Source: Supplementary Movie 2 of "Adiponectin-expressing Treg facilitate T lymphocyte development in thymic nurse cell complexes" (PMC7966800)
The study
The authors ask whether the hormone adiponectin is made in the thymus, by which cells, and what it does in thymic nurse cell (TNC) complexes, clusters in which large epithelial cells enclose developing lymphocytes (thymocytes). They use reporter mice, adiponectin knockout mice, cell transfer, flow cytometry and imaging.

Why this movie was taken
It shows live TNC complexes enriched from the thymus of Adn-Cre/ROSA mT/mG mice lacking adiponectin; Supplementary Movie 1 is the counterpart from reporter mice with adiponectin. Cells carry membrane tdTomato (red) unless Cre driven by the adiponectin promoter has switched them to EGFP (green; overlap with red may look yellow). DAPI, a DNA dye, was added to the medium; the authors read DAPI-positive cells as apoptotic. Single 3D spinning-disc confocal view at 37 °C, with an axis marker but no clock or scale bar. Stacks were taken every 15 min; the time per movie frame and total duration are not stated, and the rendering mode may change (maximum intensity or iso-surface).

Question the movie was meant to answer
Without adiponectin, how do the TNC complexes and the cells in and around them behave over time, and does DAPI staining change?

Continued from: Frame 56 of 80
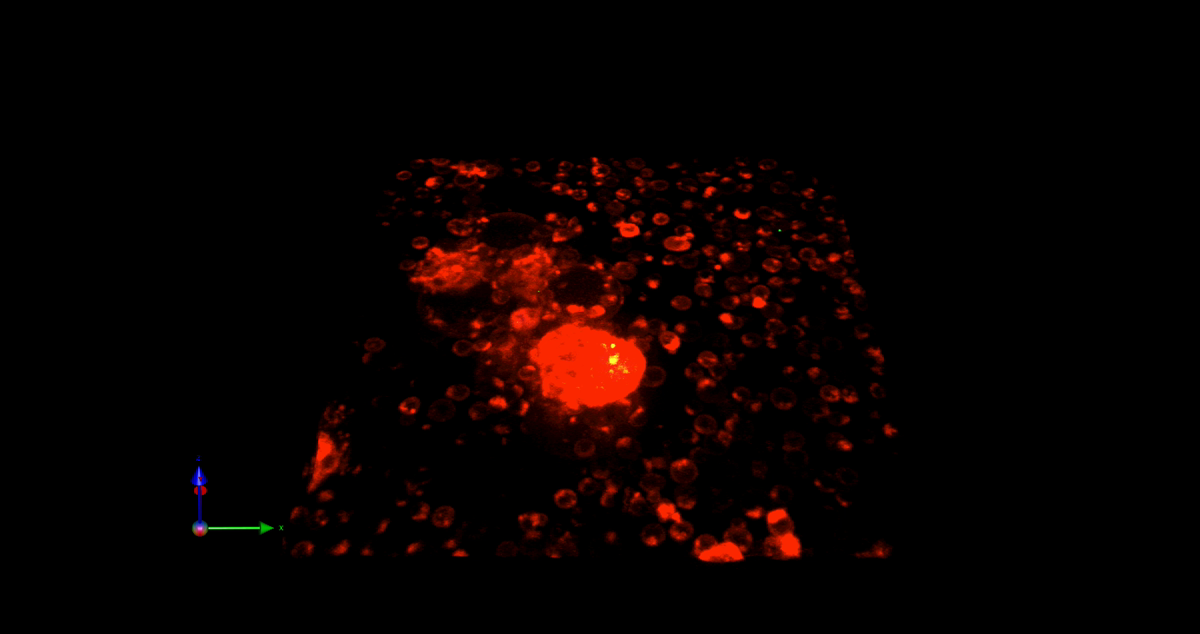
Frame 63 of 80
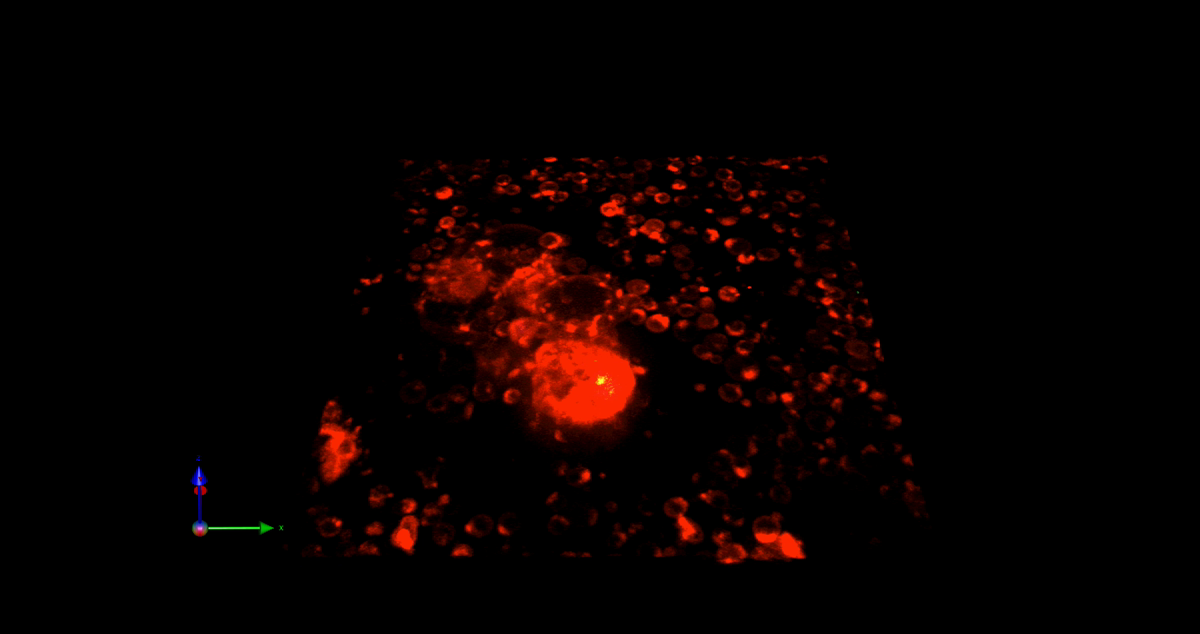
The large complex changes its surface more persistently than before: dark hollows on the flank facing the irregular region deepen and merge across successive frames, while the EGFP side stays smooth. Earlier pits came and went; these accumulate, so tdTomato-rich membrane is probably folding, thinning or opening there. Slow turning remains possible, although the EGFP patch hardly changes position. No stream of cells leaves the hollows, so release is not shown.

Lymphocyte-sized cells continue to clear from below the complex and its far side, leaving a nearly empty zone while cells persist elsewhere. This is local redistribution, by crawling or flow, rather than general loss.

A bright cell appears beyond the irregular region, then a similar one lies successively farther down, triangular, elongated and finally tapered near the field's lower edge. If it is one cell, it is highly motile and deformable, perhaps a phagocyte or activated lymphocyte. The tethered tapered cell broadens and becomes irregular. DAPI remains undetectable.

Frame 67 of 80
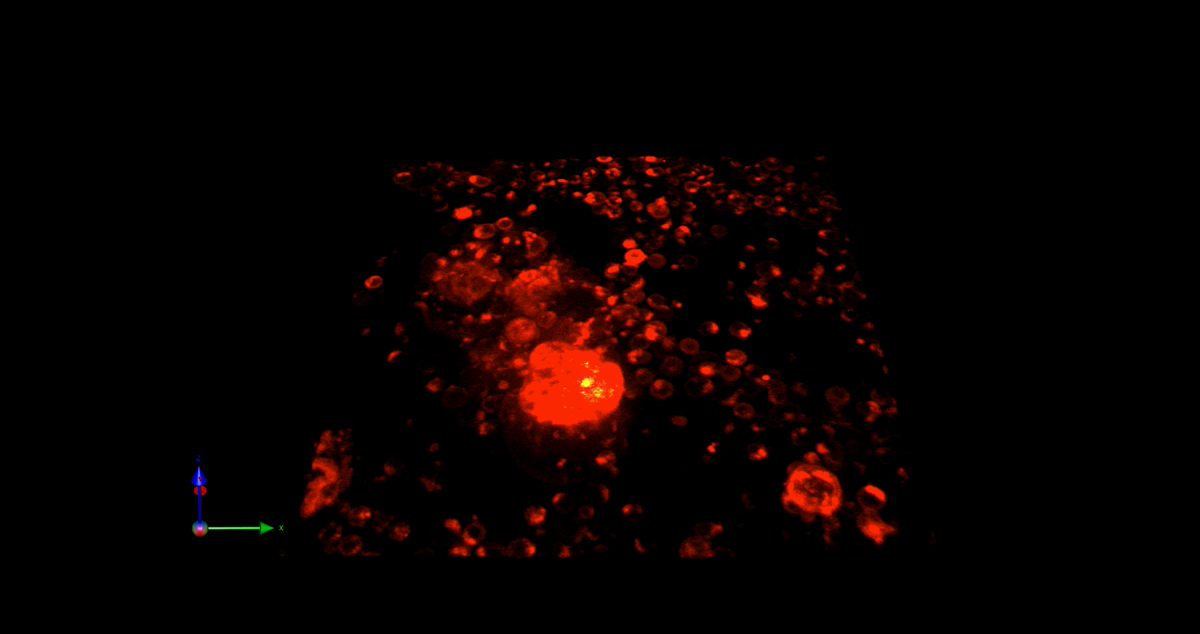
The second complex returns and gives the clearest view yet of nested membranes. It had lingered at the field's lower edge, and it now moves inward, first as a bright cap and then as a complete rounded body several thymocytes wide, with the same companions at its side: a cell with a thick tdTomato cap and a bright, pointed one. A thick tdTomato-rich outer membrane surrounds inner arcs and a fainter central outline, where the body earlier looked smooth and solid. It is probably a small TNC complex holding one or more cells, though a large phagocyte or folded membrane could look the same. Its passage inward is probably drift or rolling.

The large complex's hollows shrink again while its EGFP patch broadens and a lobe forms on its upper side. My claim of accumulating membrane opening was therefore premature; turning or changing depth, with some reshaping, fits better. Beneath it, a faint, rounded halo sharpens into the wall of a large thin-walled sac, just traceable by the end. This may be why so few lymphocytes lie there.

Lymphocyte-sized cells return to the complex's EGFP-side flank, so the clearing there was reversible, but a broad cell-free space has opened farther below. DAPI remains undetectable.

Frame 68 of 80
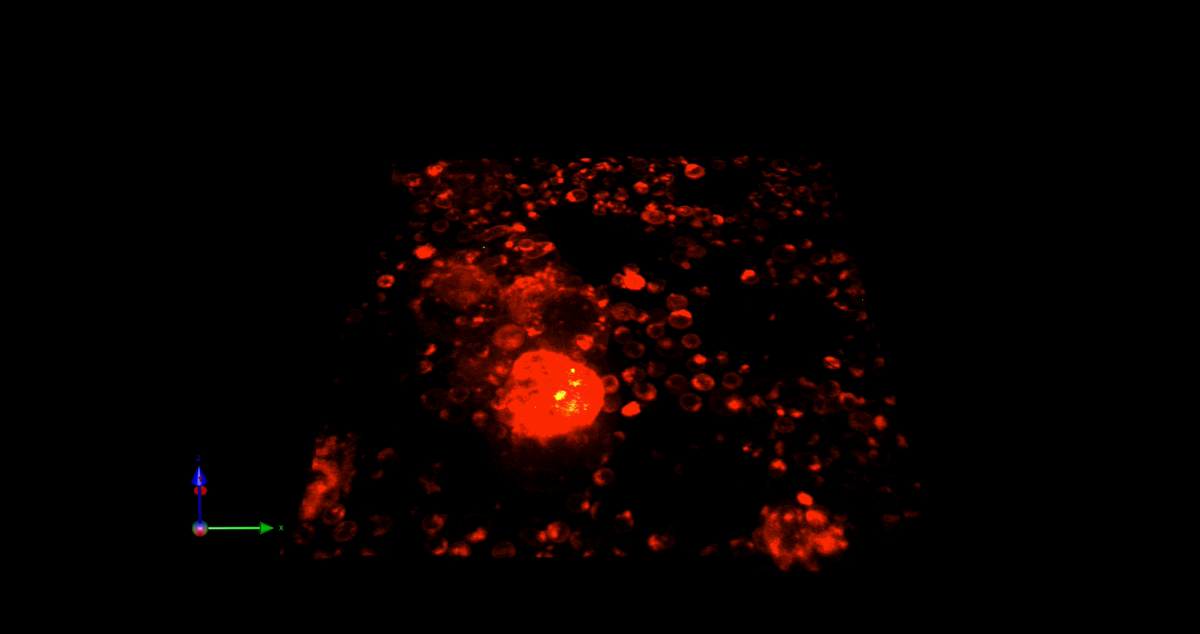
The large complex rounds up again: the upper lobe merges into a smooth outline, so it was a passing bulge or an effect of viewing depth, not lasting growth. EGFP stays on the same side but now reaches nearer the upper edge as separate spots, which fits slight turning better than newly switched cells. The neighbouring bubble remains a dark space rimmed by small cells.

Where the second complex was, near the lower edge, there is now a lumpy cluster of tdTomato-bright cells without nested rings. If it is the same body, turning or depth has exposed its cell-covered surface, or it is loosening; its ragged companions may also have swung across it, so enclosure remains unproven.

Several lymphocyte-sized cells touch or lie close to the EGFP-side flank, with a bright angular cell just beyond, but none is seen emerging. Above the irregular region, a stretched cell with one bright end suggests motility. DAPI remains undetectable.

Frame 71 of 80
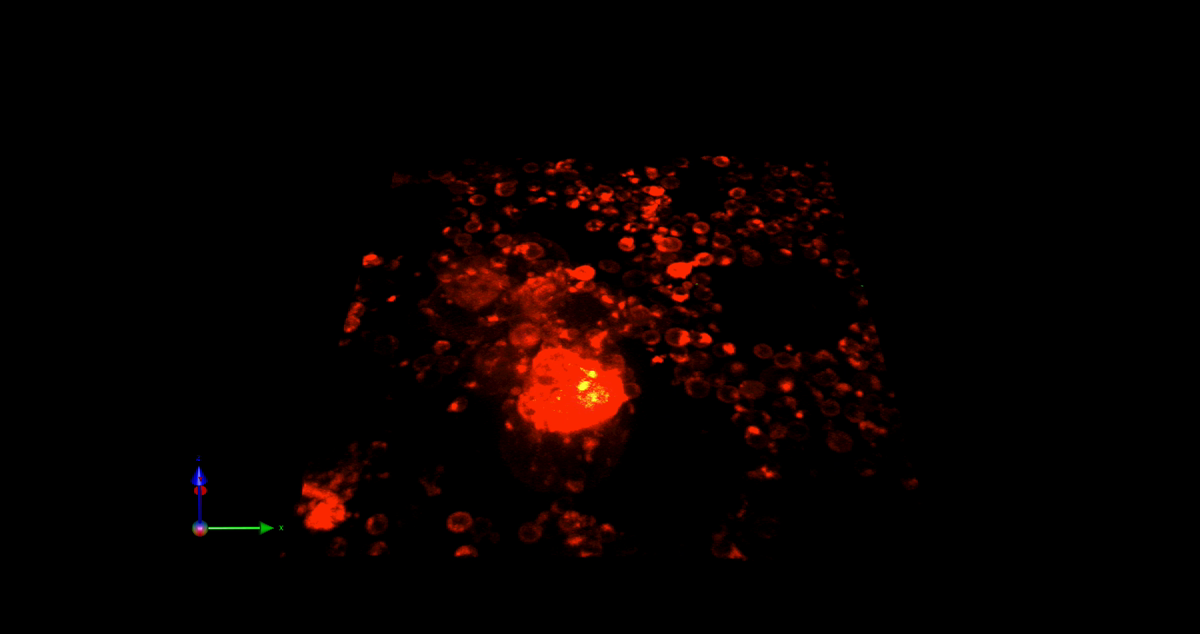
A large, thin-walled sac lies against the underside of the large complex, and it probably keeps lymphocytes out of that space. Its wall is only a faint glow at first, then becomes clear over the last two steps, with a few small bright cells or fragments on or within it. The clearing below the complex may therefore partly reflect exclusion by this sac, and not only crawling or flow. Swelling or a change in depth could explain why it shows more clearly now.

Far to the complex's EGFP side, lymphocytes now surround a broad, rounded, empty space with a sharp edge. An unlabelled bubble or swollen sac could be pushing them aside, but no wall is visible there, so currents in the medium remain possible.

A bright cell beyond the neighbouring bubble approaches over two steps, draws out a narrow end toward the irregular region, and then stays there. Approach followed by attachment fits an adherent phagocyte or activated lymphocyte, and argues against one-way release of such cells.

The second complex slips out at the lower edge, so its enclosure cannot be tested. The large complex's EGFP patch brightens and spreads slightly, within its earlier fluctuation. DAPI appears only as a fleeting speck.

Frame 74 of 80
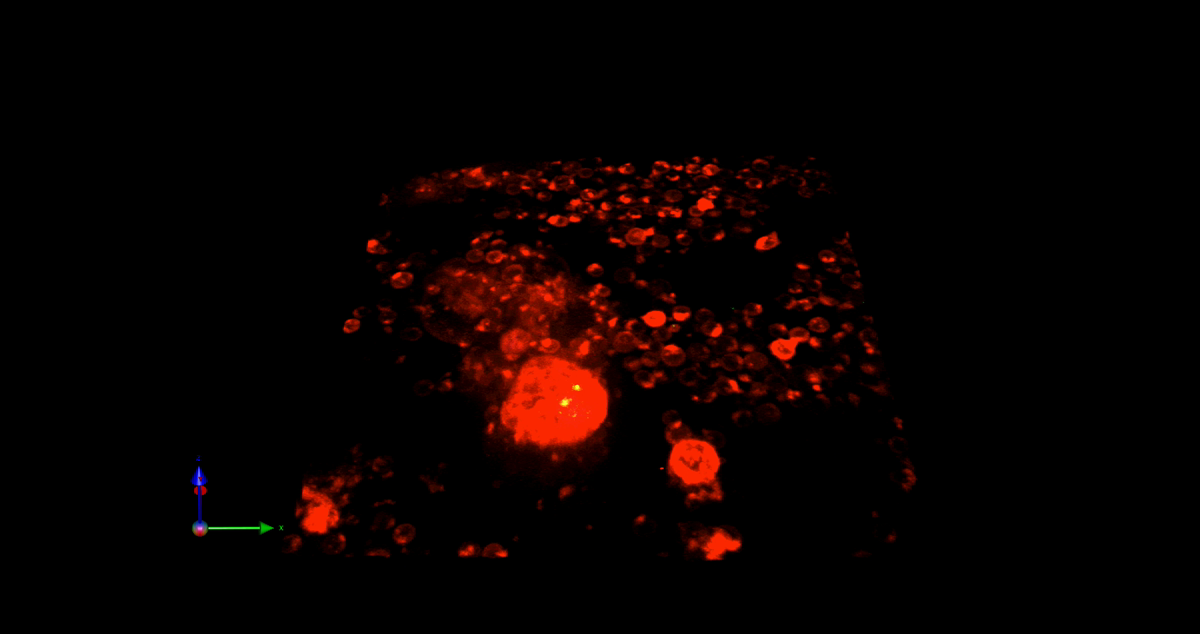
A compact body several thymocytes wide comes into view beside the large complex, with small cells pressed to it above and below. Its thick tdTomato-rich rim surrounds a dimmer, irregular centre, compatible with a small TNC complex or a large phagocyte. It appears within one step with no visible approach, so it was probably carried in, perhaps from another depth; nothing shows that it budded from the large complex. A bright, ragged cell cluster gathers near the field's lower edge just before, and lies beneath it when it appears. In size, rim and companions it matches the second complex, so this is probably its return.

Beyond the neighbouring bubble, the bright cell I called adherent keeps its narrow end for two steps; then a similar, rounded cell lies farther out. If it is the same cell, its attachment was temporary. Another bright cell, successively tailed, rounded, elongated and knobbed, appears to crawl outward past thymocytes.

The large complex becomes smoother and rounder as its EGFP shrinks steadily to two main spots, probably through turning or depth, not reporter loss. The sac's wall fades from view, yet the space stays sparsely occupied. DAPI remains undetectable.

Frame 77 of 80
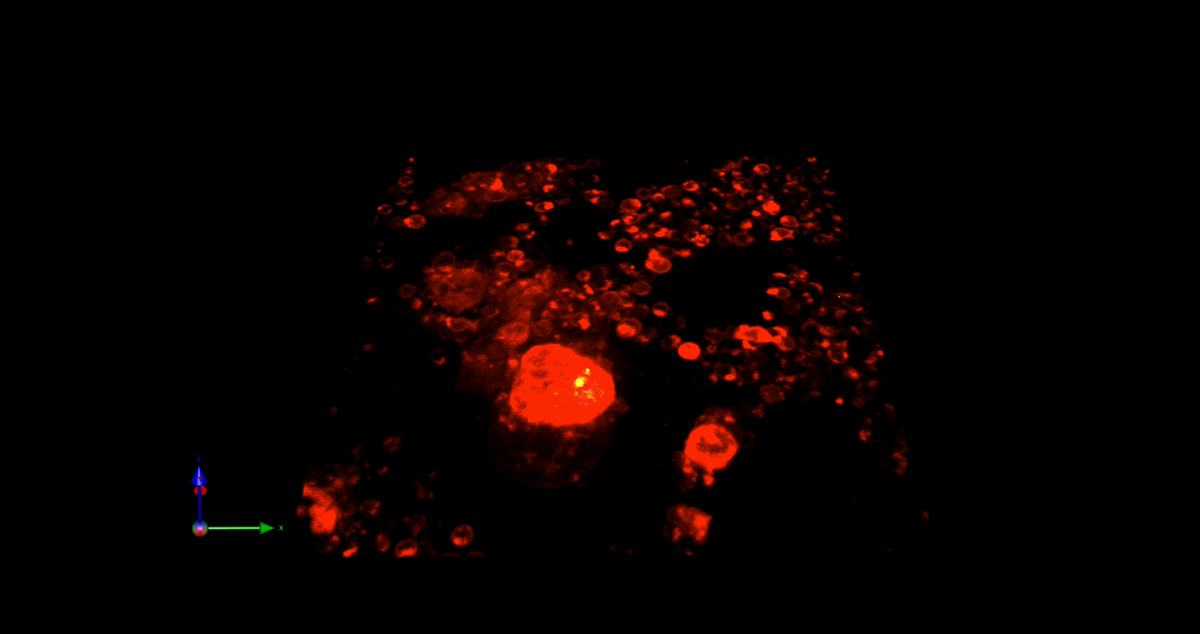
The compact body keeps its small cells attached above and below as it shifts outward, so these contacts survive movement. Its rim stays thick while the tdTomato-poor centre changes at every step: first irregular, then divided into several cell-sized outlines, finally a dark crescent around a brighter core. Enclosed thymocytes moving inside a small TNC complex would do this, but turning or folded membranes would too.

A faintly outlined lymphocyte-sized cell sits on the large complex's EGFP-side flank for three steps. It probably adheres there; its arrival or emergence is not seen. The sac's wall beneath the complex returns over the last two steps, so it had only left view, which supports exclusion of lymphocytes by a persistent sac.

EGFP reappears in the compact neighbour for two steps after long being undetectable, while the large complex's patch spreads again and then contracts slightly. The recombined cells are therefore still there, and the earlier losses of EGFP reflect turning or depth.

Among the free cells, a bright tailed cell, probably the same one throughout, elongates, becomes triangular and ends lobed, fitting a motile phagocyte or activated lymphocyte. DAPI remains undetectable.

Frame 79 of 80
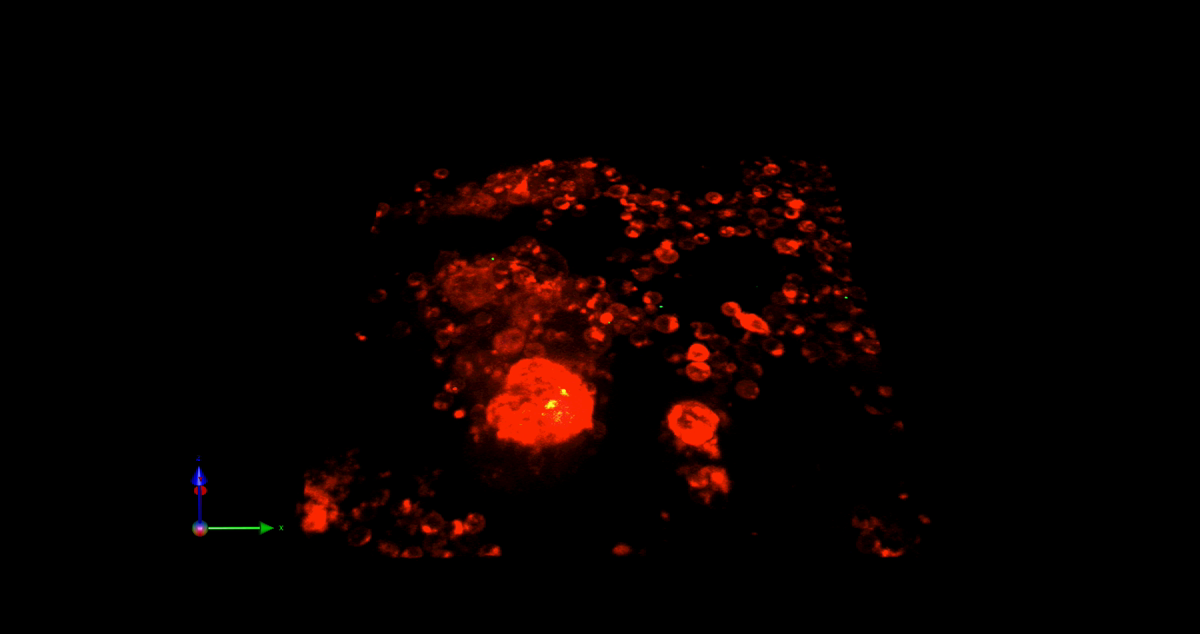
Lymphocyte-sized cells hold onto these complexes only loosely. On the large complex's EGFP-side flank, a faintly outlined cell is drawn out into a spindle with one tapered end still touching, and a step later it can no longer be recognised there. Detachment by crawling or flow fits, but if this is the cell that had been sitting on the surface, it tells us nothing about release from inside.

The compact body shows rounded, cell-sized outlines within its rim and a round cell on its upper edge, then a divided tdTomato-poor centre without that upper cell. The cells below stay attached, so those above adhere less firmly. Enclosed thymocytes remain plausible but unproven.

Nearby, bright cells gather into a touching group, then two lie flattened against each other. This suggests adhesion; no division is seen.

The large complex becomes notched on the flank away from its EGFP, whose main spots persist. The sac's wall dims again, and DAPI remains undetectable.

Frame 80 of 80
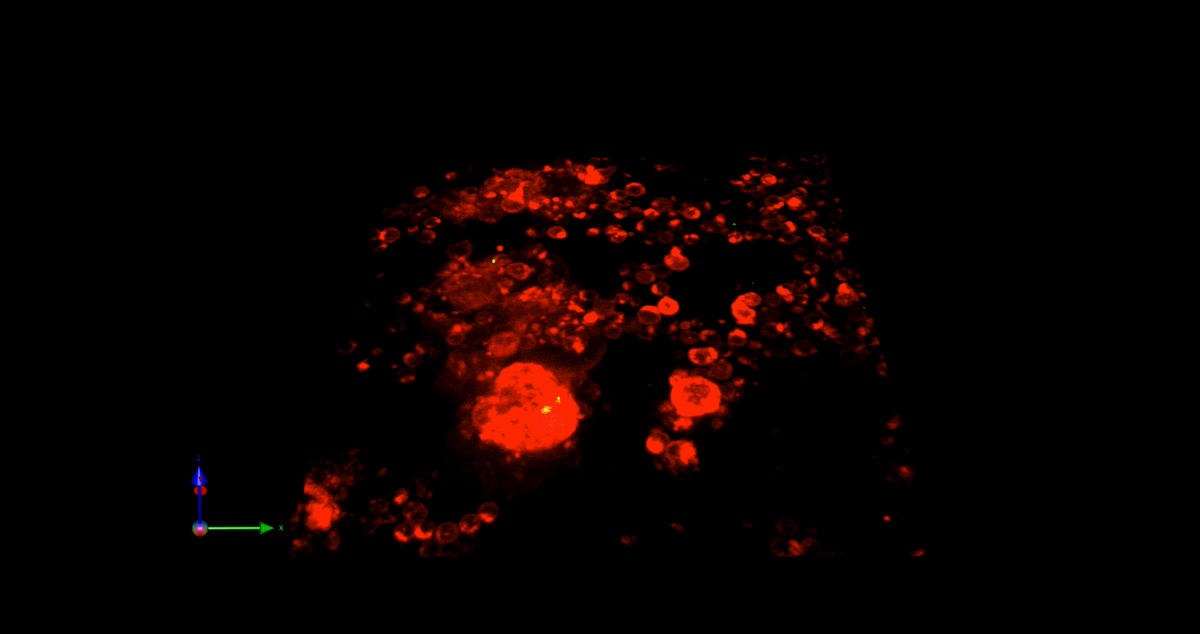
The system ends intact but changed: the large complex stays tdTomato-bright among restless, loosely adherent cells, yet it is about a fifth narrower than early in the movie and lumpier, and the smaller rounded body beyond it has dimmed to a faint net. The compact body and the cluster below it shift together while the large complex moves a little the other way, so local drift or rolling, not stage movement alone, still carries these bodies about. The compact body's divided centre becomes one granular, tdTomato-poor patch inside a thick rim, and a small bright cell sits on its shoulder. Such rapid change favours turning or folded membrane at least as much as enclosed thymocytes moving.

The two flattened cells are no longer recognisable as a pair there, while another touching pair lies nearer the irregular region, so these contacts seem brief. The large complex's notch fills in, and its two main EGFP spots persist.

No cell has shown sustained DAPI staining, so detectable death did not accumulate without adiponectin. The adiponectin-positive counterpart, Supplementary Movie 1, behaves differently: DAPI-positive nuclei multiply until they fill its large complex. With one complex of each kind, that contrast cannot yet be called an effect of the hormone. Release of enclosed thymocytes was never clearly shown.

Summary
Thymic nurse cell (TNC) complexes are epithelial cells enclosing thymocytes. In these adiponectin-deficient complexes, a large tdTomato-rich body persists through all 80 frames (about 20 h if each frame is one 15-min stack, which is not stated). It holds its size until about frame 25, then contracts: it is about a fifth narrower at frame 57 than at frame 9, with a sharp edge, and ends lumpier. Cell loss, compaction, turning or depth could explain this. The smaller rounded body becomes granular and dim by frame 15. Bubbles swell early, and a thin-walled sac is traceable beneath the large complex from about frame 67.

Lymphocyte-sized cells crowd around the large complex by frame 25, then thin out below it by frame 56. Bright, deformable cells touch and leave its shoulder (frames 29–56); one probably crawled in from the nearby bubble, and the origin of the first is hidden. A second, smaller complex arrives at frame 6, drifts to the field edge, returns at frames 64–67 showing nested membranes, and is probably the compact body of frames 74–80. EGFP, marking adiponectin-promoter history, stays on the large complex; in the compact neighbour it fades, vanishes by frame 55 and reappears at frames 75–76, so its absence was at least partly turning or depth.

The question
Largely answered for this one complex, not for the hormone. Without adiponectin, the main complex persists, contracts and becomes less smooth, while surrounding cells adhere, change shape, crowd and disperse. Contacts are mostly loose, and emergence of an enclosed thymocyte is never clearly shown. DAPI appears only as isolated specks; no cell stains in a sustained way.

The adiponectin-positive counterpart (Supplementary Movie 1, 69 frames, same stated dye and interval) differs sharply. Scattered DAPI spots appear by about frame 7, roughly 15 patches by frame 19, and stained nuclei fill most of its large complex by the end, while its tdTomato dims. It also holds a bright, stable EGFP-positive cell throughout. On the authors' reading, apoptosis rises with adiponectin present and not in its absence. The stain is visible there even through bright tdTomato, so masking is a weaker excuse for its absence here, where dim bodies and free cells also stay unstained. Still, no DAPI-positive cell in this movie confirms the detection settings, DAPI entry marks membrane leakage, and early apoptotic cells can exclude it. One complex per genotype cannot assign the difference to the hormone; replicate complexes at identical settings would.

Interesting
First, free cells change from mostly even membrane rings (frame 1) to many with tdTomato gathered into caps or spots; strongly uneven cells rise from about one in eight to more than half. Uneven cells also become commoner in the counterpart, so capping is probably not specific to adiponectin loss. It could mean motile polarisation, membrane internalisation or early, DAPI-negative death. I am fairly sure of the trend, unsure of its cause. Annexin V, a caspase reporter and cell tracking would separate these.

Second, lymphocytes are sparse where the thin-walled sac lies, and a sharply bounded cell-free space appears elsewhere from frames 70–71. Swollen, weakly labelled sacs may exclude cells. The counterpart's complex also carries a thin-walled sac early on, so sacs need not reflect lack of the hormone. Confidence is moderate for the first site and low for the second. A fluid-phase dye and a second membrane dye would show any hidden walls.

Third, a bright deformable cell beside the complex carries an EGFP spot (frames 35–49, with gaps) that is later not visible. It may be a phagocyte taking up EGFP-marked membrane, though a promoter-history cell is possible. Confidence is low. Macrophage, dendritic-cell and T-cell markers with lysosomal dye and faster imaging would test this.

